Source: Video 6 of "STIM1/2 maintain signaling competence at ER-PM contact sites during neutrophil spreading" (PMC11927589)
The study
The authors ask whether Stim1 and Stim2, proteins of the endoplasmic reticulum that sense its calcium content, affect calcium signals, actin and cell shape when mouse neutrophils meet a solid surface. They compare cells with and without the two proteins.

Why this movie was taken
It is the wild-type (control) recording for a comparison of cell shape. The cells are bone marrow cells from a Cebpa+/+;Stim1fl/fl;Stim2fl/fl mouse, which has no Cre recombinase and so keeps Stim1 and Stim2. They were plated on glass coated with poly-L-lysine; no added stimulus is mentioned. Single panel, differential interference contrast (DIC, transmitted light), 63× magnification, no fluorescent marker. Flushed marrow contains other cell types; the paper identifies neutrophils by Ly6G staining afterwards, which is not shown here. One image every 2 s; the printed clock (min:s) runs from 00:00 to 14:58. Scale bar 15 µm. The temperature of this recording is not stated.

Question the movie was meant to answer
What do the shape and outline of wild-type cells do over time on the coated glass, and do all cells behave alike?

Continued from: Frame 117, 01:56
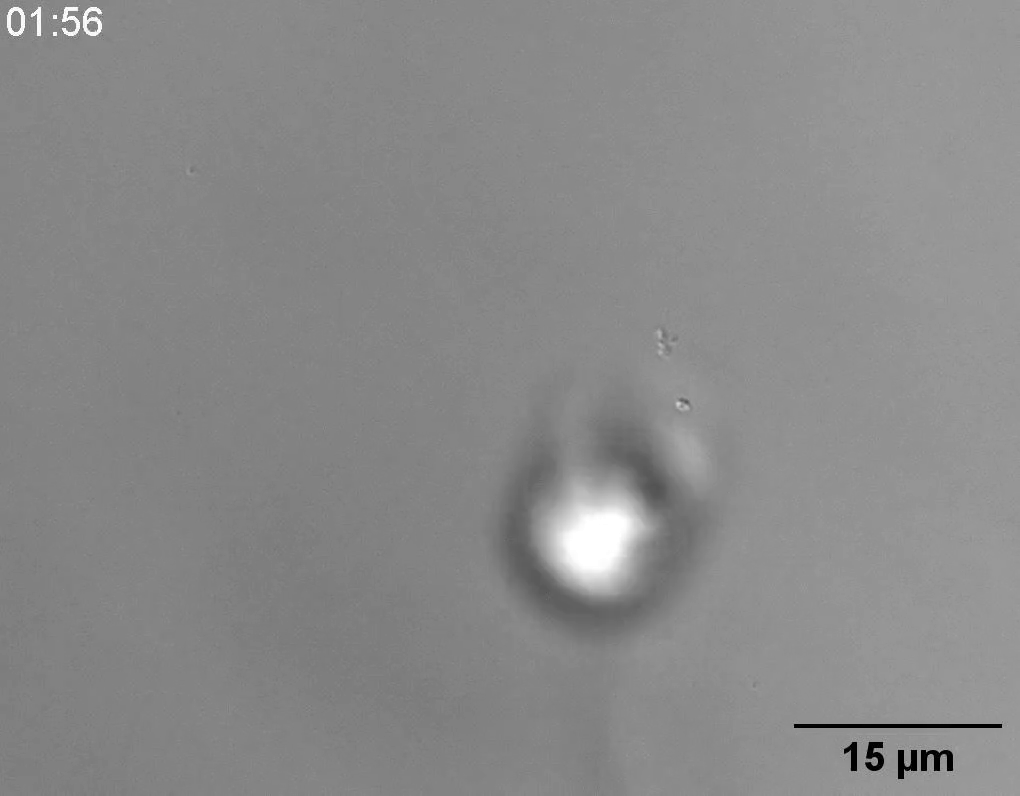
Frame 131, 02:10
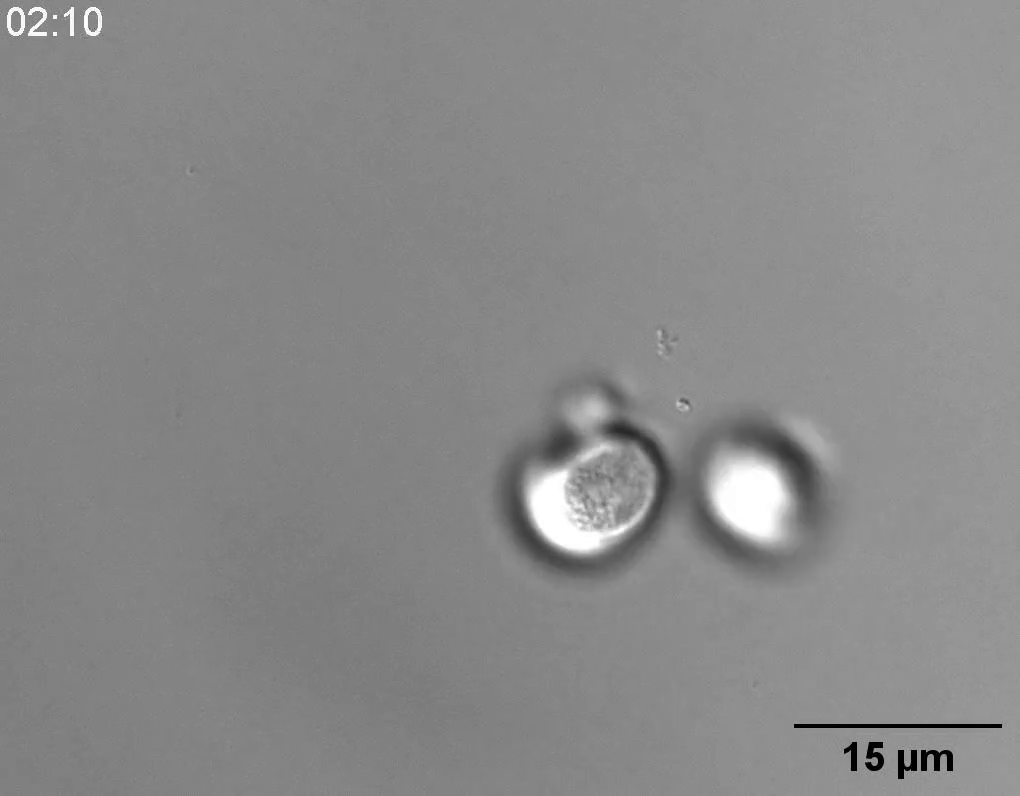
The first marrow cell has landed and taken hold, and a second is about to follow. Between 01:58 and 02:00 a sharp, granular patch appears beneath the first cell, in focus with the stuck particles, so it is probably the contact zone. It widens from about 5 to 6.5 µm by 02:04, then almost stops, while the cell's sideways drift ends.

Fast widening that then slows fits poly-L-lysine pulling the membrane flat until spare surface folds and cortical tension resist. Early actin-driven spreading cannot be excluded, but no lamella extends beyond the body. The bright crescent is probably the still-rounded cell above the glass. The texture may be granules or folded membrane. A blurred body about 4 µm wide beside the cell could be a bleb or a small attached fragment.

The second cell's broad ring condenses into a bright core, confirming the faint band as an approaching cell. It shows no contact patch and still moves about 2 µm between 02:08 and 02:10, so it is probably not yet anchored.

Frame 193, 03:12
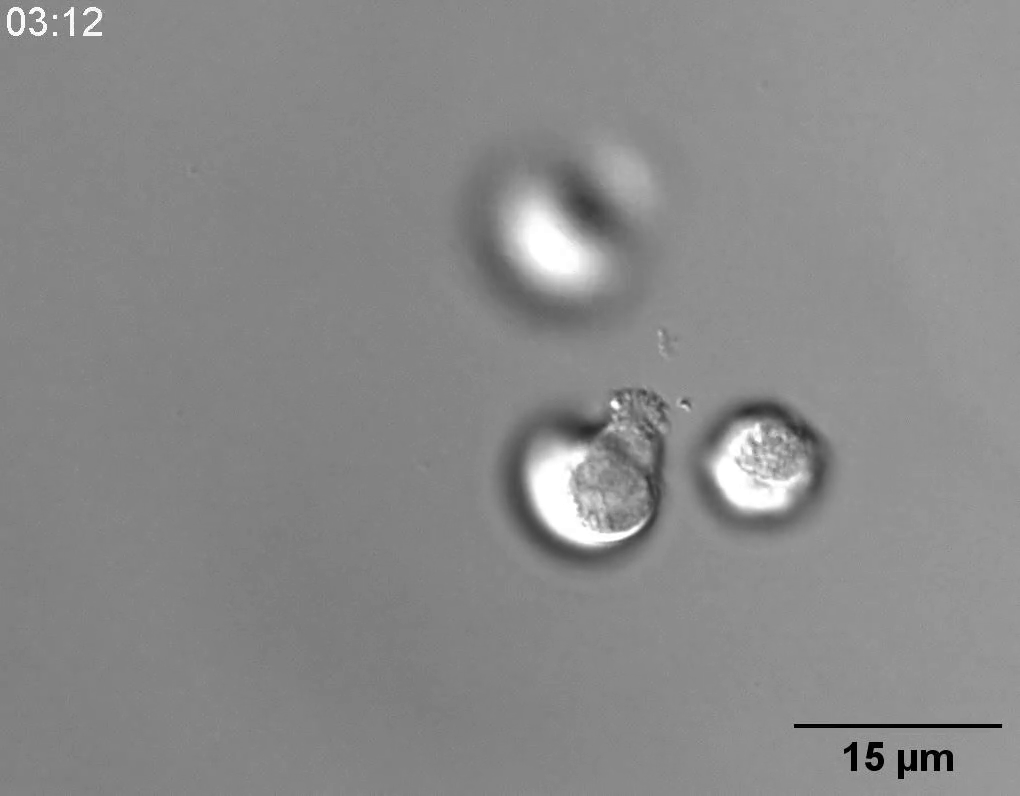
The two landed cells now behave differently: the first lays a protrusion on the glass, while the second stays rounded. The first cell's blurred side body comes into focus between 02:40 and 03:02, its tip sharpening first, then the neck that joins it to the main contact zone. The joined contact becomes about 10 µm long, while the original patch hardly changes. Contact starting at the tip suggests that an existing overhanging protrusion was lowered and captured by poly-L-lysine, rather than a lamella growing along the glass from the patch. Actin may have moved it, but DIC cannot show this. The neck makes the earlier idea of a separate fragment less likely, and the body's persistence and granular texture argue against a simple short-lived bleb.

The second cell had landed by 02:20. Its contact, about 5 µm wide, then barely grows, with no lamella, so adhesion alone has not made it spread. A third cell is sinking, still unfocused, and drifts roughly 15 µm in 10 s, probably carried by the medium.

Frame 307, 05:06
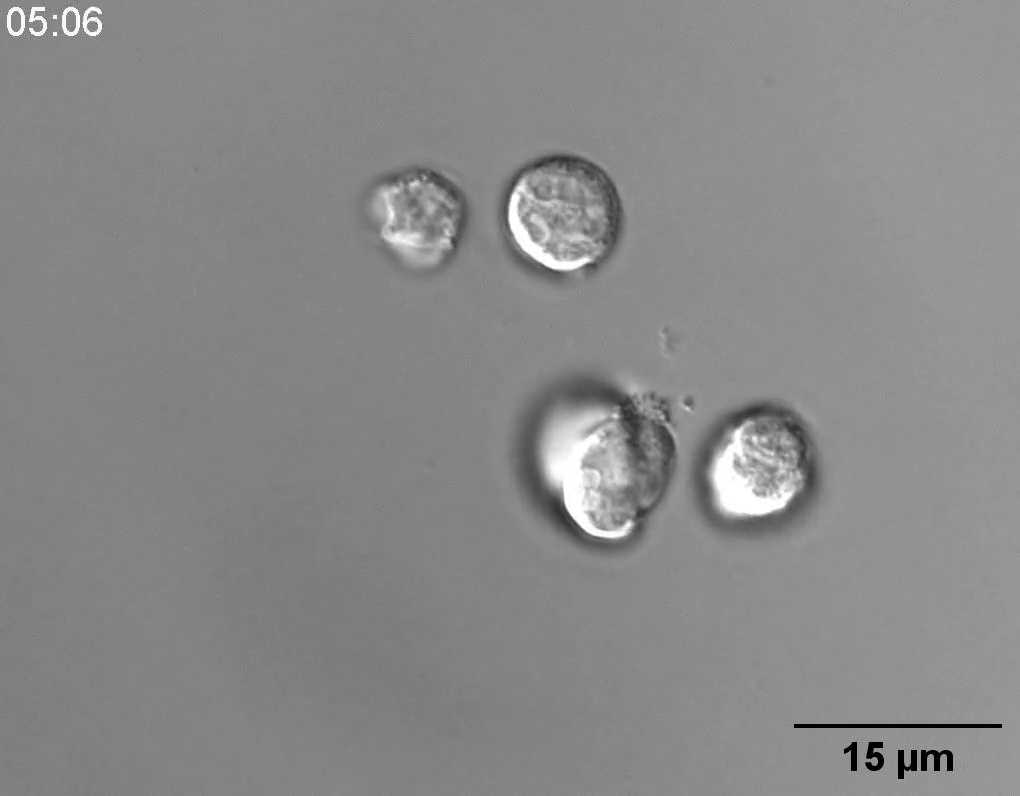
The marrow cells are now reshaping on the glass, and they do so differently. The third cell lands by about 03:20 and stays round, its outline widening from about 7.5 to 8 µm by 03:44, which fits spare membrane feeding a growing contact through adhesion, actin pushing or both. Its later widening, to about 8.5 µm, is weaker evidence: from about 03:40 the stuck particles slowly blur, so the focus is rising above the glass and cuts each round body nearer its widest level. No lamella extends beyond the body. The curved lines inside could be membrane folds or nuclear lobes.

The first cell fills the neck between its patch and protrusion by about 04:08, then its raised body shifts toward the protrusion while the granular tip stays anchored. Focus alone would not move it sideways, so this suggests internal force, probably actin and myosin, although uneven adhesion could also tilt the body.

The second cell's outline becomes angular and lengthens to about 9 by 7 µm, so its earlier quiet was partly delay. A fourth, smaller cell lands by 04:08 with an irregular outline, which may reflect uneven adhesion or another cell type.

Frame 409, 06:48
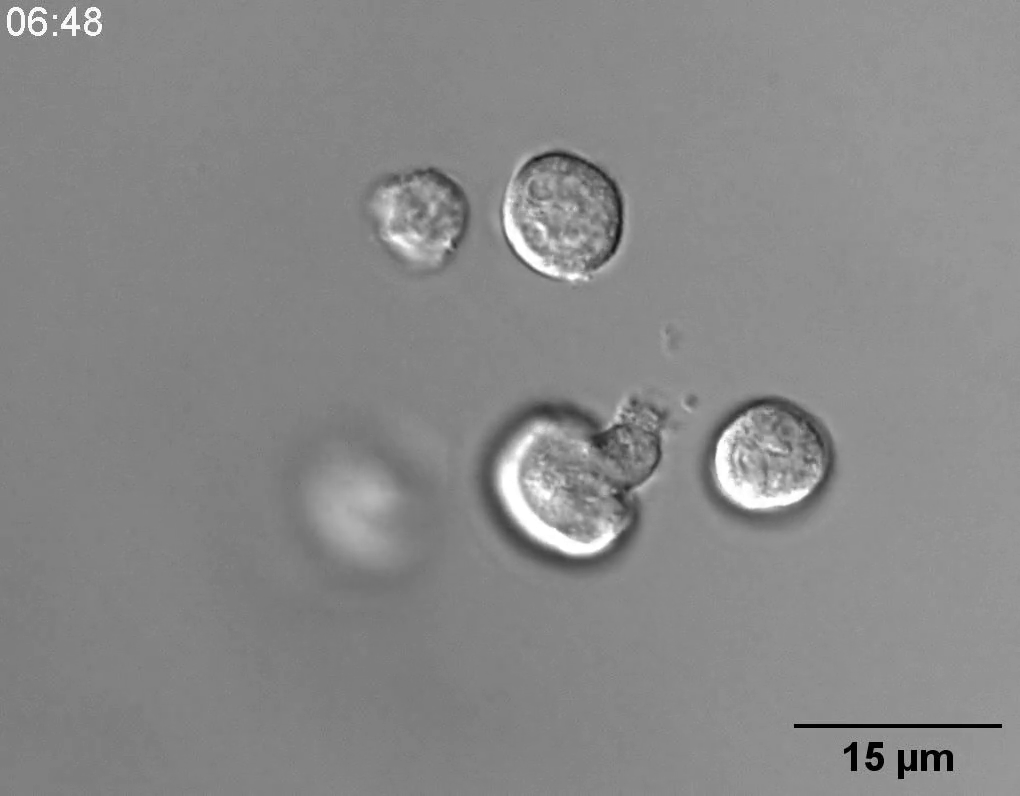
The marrow cells now diverge clearly: the first redistributes its mass between two attached regions, while the second rounds up. In the first cell, the raised body swings away from the granular tip by 05:56, reversing the earlier shift and leaving a rounded lobe about 7 µm across. The body then settles on the far side, where a new textured region comes into focus by 06:14 and expands as the lobe shrinks to under 5 µm. The focus changes little between these moments, so the exchange is real. It suggests that cytoplasm flows through the constriction in one cell, probably driven by cortical actomyosin, though a pair of adhering cells is not excluded. The tip stays anchored, perhaps the start of a retracting rear, but no thin lamella leads.

The second cell loses its angles, its narrowest width growing from about 7 to 8 µm while its length stays near 9 µm, so its irregular edge was a passing stage. Whether it also spread is unclear: its mean width gains about 0.8 µm, but the third cell gains about 0.6 µm while hardly changing shape, as the slowly rising focus could produce. The third also shows a small fringe at its edge. The fourth barely changes, and a fifth is sinking, still unfocused.

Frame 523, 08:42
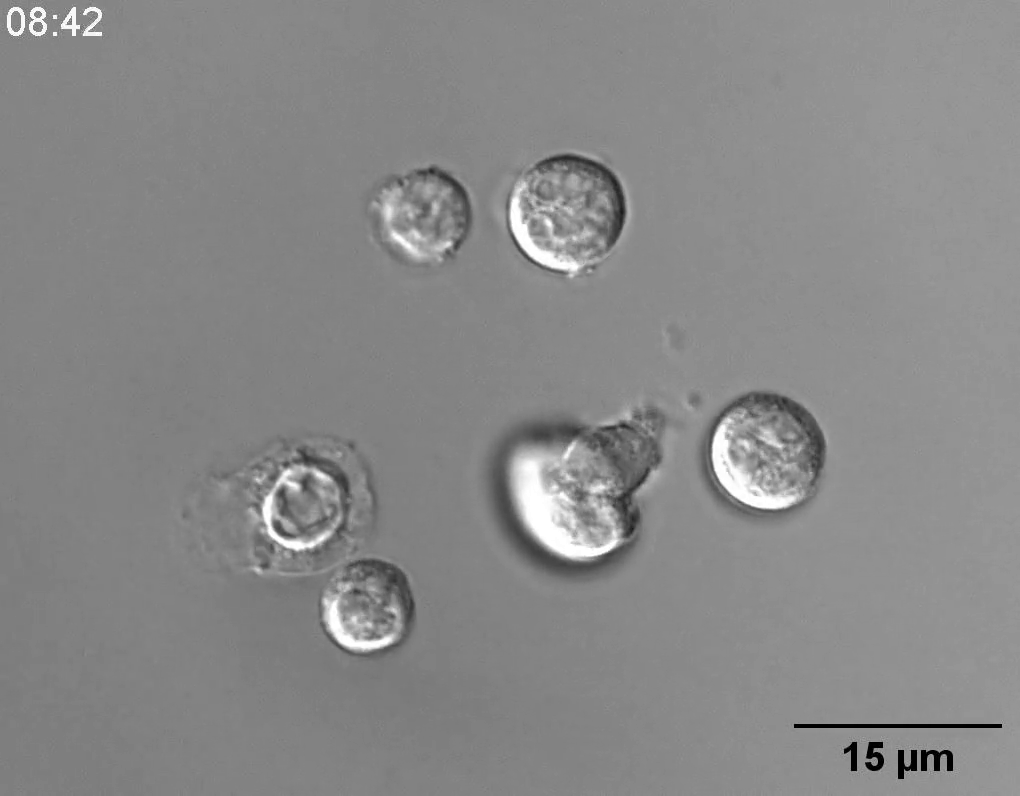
The fifth cell introduces a new shape, with a sharply outlined nucleus-like body about 6 µm wide inside a thin, granule-speckled skirt. It was already unusual while sinking: its focused bright centre was only about half as strong as that of the other cells at a similar stage, so it bent light weakly before it touched the glass. By 07:08 it is flat, with a blurred flap on one side that then comes into focus and extends, making the cell about 14 µm long by 07:44, after which it nearly stops. Live actin-driven spreading could contribute, but weak refraction before contact, pale cytoplasm and a motionless nucleus probably indicate a cell that arrived leaky or dying; without a viability dye this is unproven. A sixth cell lands beside it by 07:44 and stays round, about 6.8 µm wide, so neighbours on the same coating respond differently.

In the first cell, the lobe near the anchored tip swells back to about 7 µm by 08:42 while the in-focus part of the main body narrows. This reversal supports contents moving back and forth, perhaps by cortical contraction, and weakens the earlier retracting-rear idea. The third cell becomes slightly rounder and smaller, from about 9.1 to 8.6 µm, suggesting cortical tension; the second becomes almost circular and the fourth barely changes.

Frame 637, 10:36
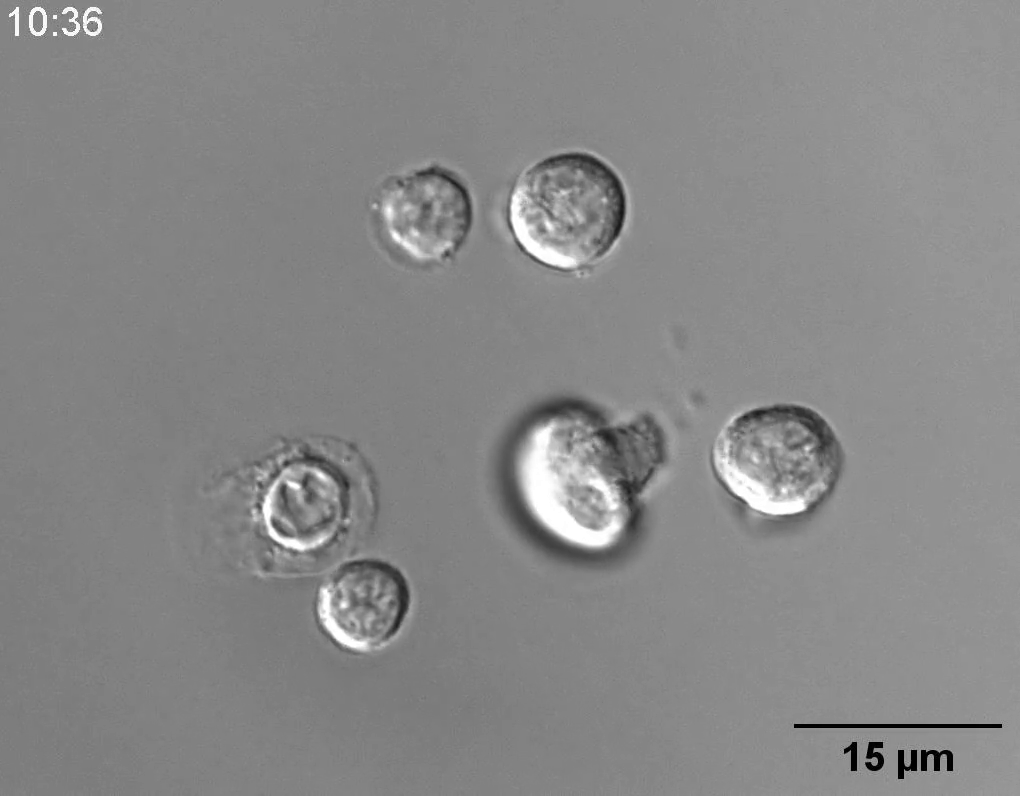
The first cell now passes its contents between two attached regions, while a round neighbour breaks symmetry. The first cell's lobe beside the anchored tip drains to a wedge by about 09:10, refills to a rounded shape by about 09:50–10:10, then empties again by 10:36 as the main body fills and its constriction opens. The two emptyings lie roughly 85 s apart, which supports repeated cortical contraction and relaxation rather than one-way migration, but two events do not make a rhythm. In mouse embryo cells, periodic waves of cortical contraction are a sign of actomyosin contractility (PMC8982894); neither myosin nor calcium is visible here.

The round cell facing that tip bulges outward at about 09:20, partly recovers, then flattens into corners by 10:16. By 10:36 it is an oval about 9.2 by 8.2 µm, displaced somewhat under 1 µm, with a blurred protrusion on one side, outside the focal plane. Its internal folds also rearrange, so this is probably active cortical reshaping, and its earlier round state was not final.

The other round cells barely change their outlines. The fifth cell's nucleus-like body stays still, which fits a dying cell but does not prove it.

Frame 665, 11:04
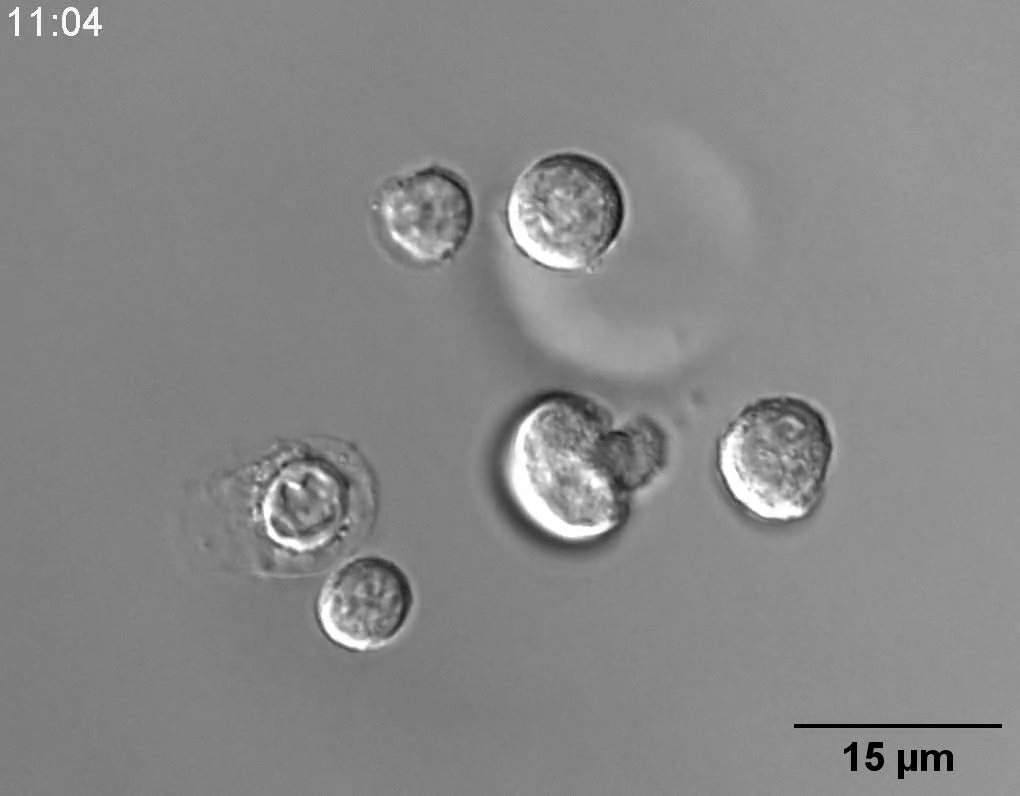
The round cell facing the first cell's anchored tip keeps remodelling its cortex without travelling. Its edge retreats on the flank away from the first cell while the outline bulges across the old long axis. An oval about 9.2 by 8.2 µm becomes one about 9.1 by 8.1 µm whose long axis has turned by roughly 50°, with a flattened far side and one corner by 11:00. The blurred protrusion disappears by about 10:50 without becoming a lamella, so it was short-lived. Changes this local and opposed fit shifting cortical contraction, probably actomyosin, better than passive spreading or even tightening.

The first cell's two textured regions merge into one kidney-shaped area as the body's bright rim thins. The focus is steady over this interval, so the raised body is probably settling lower, although the focal plane now lies above the glass and the merged area need not be contact. The constriction narrows again and the lobe beside the tip rounds slightly, to about 5 µm: perhaps the start of another refill.

The other attached cells barely change. A seventh cell appears overhead by 11:00 and shifts nearly 20 µm in 4 s, so it is carried by the medium and still unattached.

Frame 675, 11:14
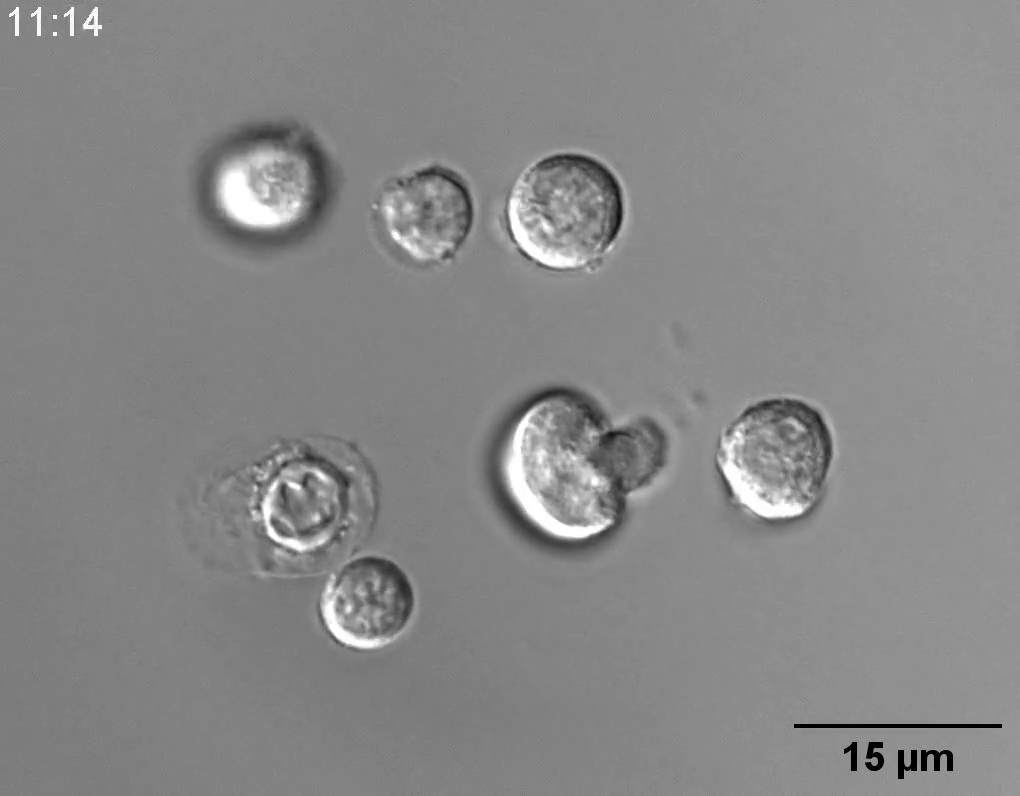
The seventh cell is landing, and its first contact with the glass is probably forming at about this time. The cell passes above the two neighbouring attached cells without displacing or sticking to them. Its broad ring condenses by 11:12 into a bright core, and at 11:14 a finely textured patch about 4–5 µm wide is nearly in focus within the raised body. The focal plane now lies somewhat above the glass, so this patch may still be short of contact. The cell's drift slows from roughly 4–5 µm/s to about 2 µm/s, then 1 µm/s. Flow weakens toward a wall, so the slowing needs no adhesion before the last moments. As the cell still shifted about 2 µm in the final 2 s, firm capture by poly-L-lysine is not yet shown, and nothing indicates actin-driven spreading.

The first cell keeps its kidney-shaped body and a lobe of about 5 µm beside the tip, so the suggested refill has not developed. The round cell facing that tip only softens its corner, making this a quieter spell in its remodelling. The flattened cell's nucleus-like body remains still.

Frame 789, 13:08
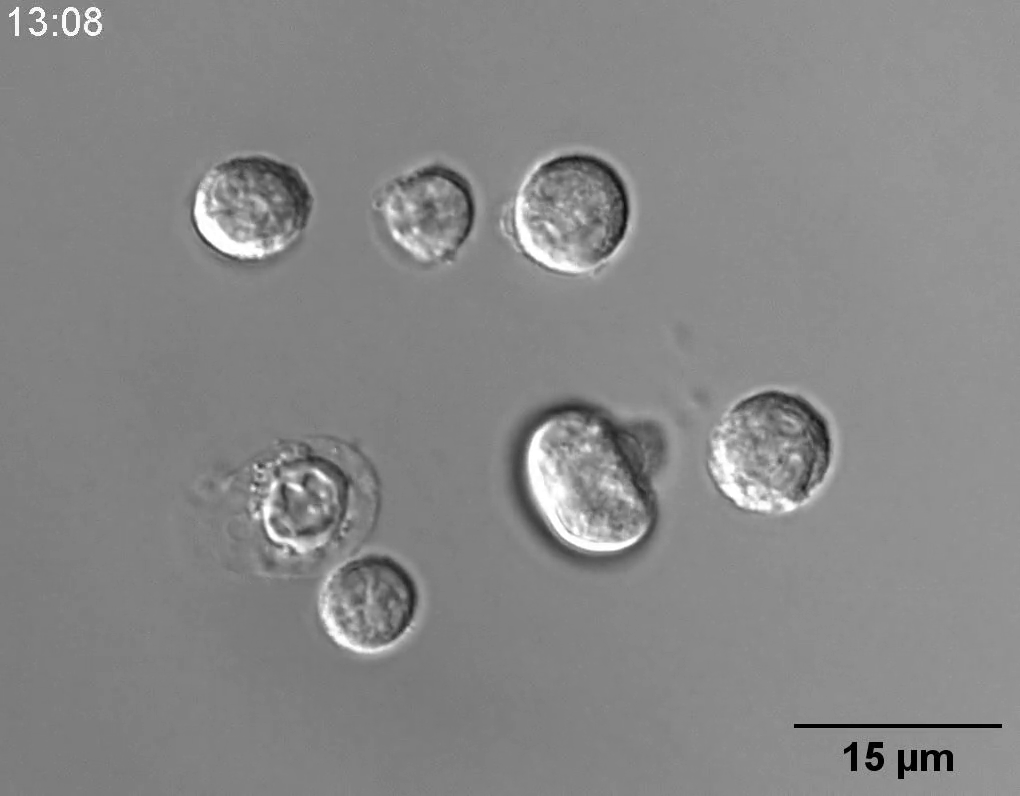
The seventh cell is now held on the glass and changes its edge straight away, whereas the second took more than a minute to change shape. It still slides by about 1.5 µm until about 11:30, then stays within roughly a micrometre, so its grip firmed only after landing. Its outline alternates between rounded and angular at a nearly constant mean width of 8.1–8.3 µm, ending as an oval of about 8.7 by 7.6 µm with one corner. Such reversible changes without net spreading or travel suggest shifting actomyosin tension against local adhesions, not lamella-driven spreading.

The first cell's lobe narrows into a wedge by about 12:12 as the main body advances over it, by nearly 3 µm at its edge by 12:50. The lobe may be draining, partly covered by the raised body, or both. The main body smooths into a bean shape and shifts about 1 µm toward the anchored tip. No regular cycle continues.

The cell facing that tip extends a small projection from 11:52 to about 12:30, then rounds to about 8.9 µm, showing that its asymmetry was reversible. The large round cell beside the small irregular one hardly moves but puts out a small pale bulge from about 11:40, which persists: a long-lived bleb or a stuck membrane remnant. The flattened cell's nucleus-like body keeps its place.

